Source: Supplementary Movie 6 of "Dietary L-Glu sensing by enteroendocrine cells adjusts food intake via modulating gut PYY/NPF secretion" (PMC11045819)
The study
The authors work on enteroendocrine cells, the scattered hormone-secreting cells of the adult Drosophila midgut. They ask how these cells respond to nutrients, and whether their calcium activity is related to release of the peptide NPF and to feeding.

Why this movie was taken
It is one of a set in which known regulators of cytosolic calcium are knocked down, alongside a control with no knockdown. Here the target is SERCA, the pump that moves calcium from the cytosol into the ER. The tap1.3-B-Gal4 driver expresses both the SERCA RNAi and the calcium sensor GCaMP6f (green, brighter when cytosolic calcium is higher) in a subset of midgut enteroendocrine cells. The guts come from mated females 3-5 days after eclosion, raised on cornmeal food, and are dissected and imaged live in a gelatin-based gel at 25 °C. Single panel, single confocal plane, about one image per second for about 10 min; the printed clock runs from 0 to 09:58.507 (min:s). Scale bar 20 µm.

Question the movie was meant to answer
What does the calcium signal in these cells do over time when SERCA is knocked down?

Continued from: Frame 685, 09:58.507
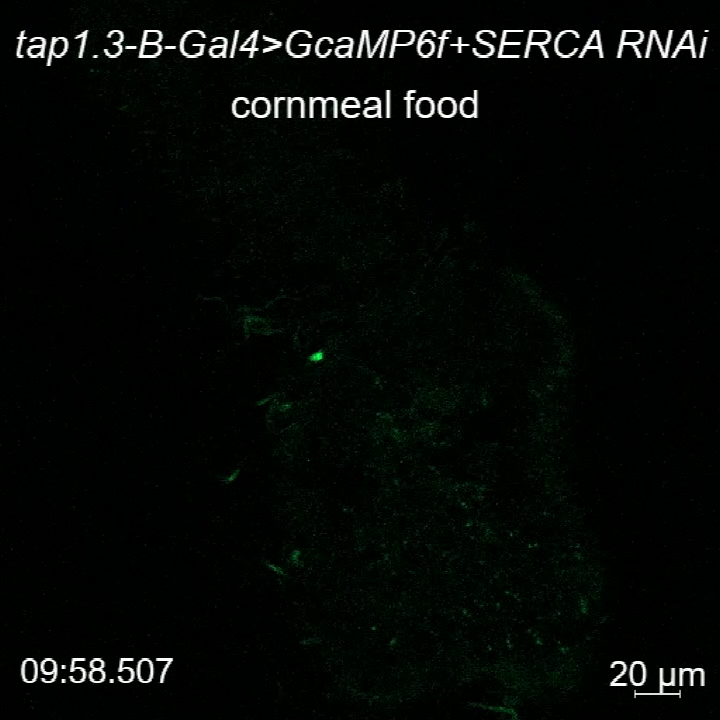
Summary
Midgut enteroendocrine cells release peptides such as NPF, a step that in secretory cells generally depends on cytosolic calcium. Calcium enters through plasma membrane channels or leaves the ER. SERCA refills the ER, while plasma membrane entry and export set the long-term cytosolic level. Losing SERCA can therefore empty the store and abolish release-driven transients, and an emptied store also opens Orai channels, which may keep calcium raised; in fly midgut stem cells a SERCA inhibitor does raise calcium [PMC5451214].

Here one compact body, probably an enteroendocrine cell, is bright at 0 s and remains so in every image to 09:58, typically within about 6% of its mean. It dips by about an eighth near 02:00 and rises by about a fifth for one image at 09:54, both small and brief. A second, much dimmer body beside an edge sliver brightens by about half at 17.8 s and is back within about 8 s, probably one weak transient. No other cell clearly fires. The fine strands, probably tracheae, and most edge slivers only drift slightly and fade slowly, as bleaching would give.

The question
With SERCA knocked down, the one clearly bright cell holds a steady signal for about ten minutes without large oscillations, and the only other activity is one weak transient in a dim body. The frames at 0 s, 17.826 s, 35.687 s, 03:14.953, 06:44.031 and 09:54.155 show this.

In the study's no-knockdown movie, several cells flash about 7–13 times in ten minutes, for some 4–35 s each, and fall back to about a quarter of their peak or less. Enteroendocrine cells elsewhere oscillate about once a minute [PMC9450890]. The knockdown gut therefore shows far fewer rises, and its bright cell sits near three-quarters of a control flash.

The movie answers the question partly. Its images are about 4 s apart, so briefer transients could be missed, but the bright signal is not clipped and large swings would show. Raised calcium is the likeliest reading of the plateau; heavy GCaMP6f expression or autofluorescence is less likely but not excluded. One bright cell in one gut cannot establish that SERCA loss caused it.

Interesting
First, only one cell is bright although the driver labels a subset of enteroendocrine cells. A few small dim bodies resemble resting cells in the no-knockdown movie, and one of them fired once, so some labelled cells may be present with low calcium; others may lie out of plane or have been lost. A calcium-insensitive red reporter with a z-stack would count labelled cells, and ionomycin with calcium, then EGTA, would show each sensor's range.

Second, the gut barely moves, typically about 0.2 µm between images, whereas the no-knockdown gut, mounted in the same kind of gel, moves about 1 µm. The stillness is certain, its cause is not: the RNAi should not act in muscle directly, altered peptide release could reduce contraction, and single guts or regions may simply differ. Comparing contractions in many control and knockdown guts would test this.

Third, small faint puncta are concentrated in one stretch of the gut and do not flash. They could be autofluorescent granules in enterocytes, luminal contents or dim labelled cells. Granules or contents seem likeliest, with low confidence. Guts without GCaMP6f, spectral imaging and a lysosome dye would separate these.

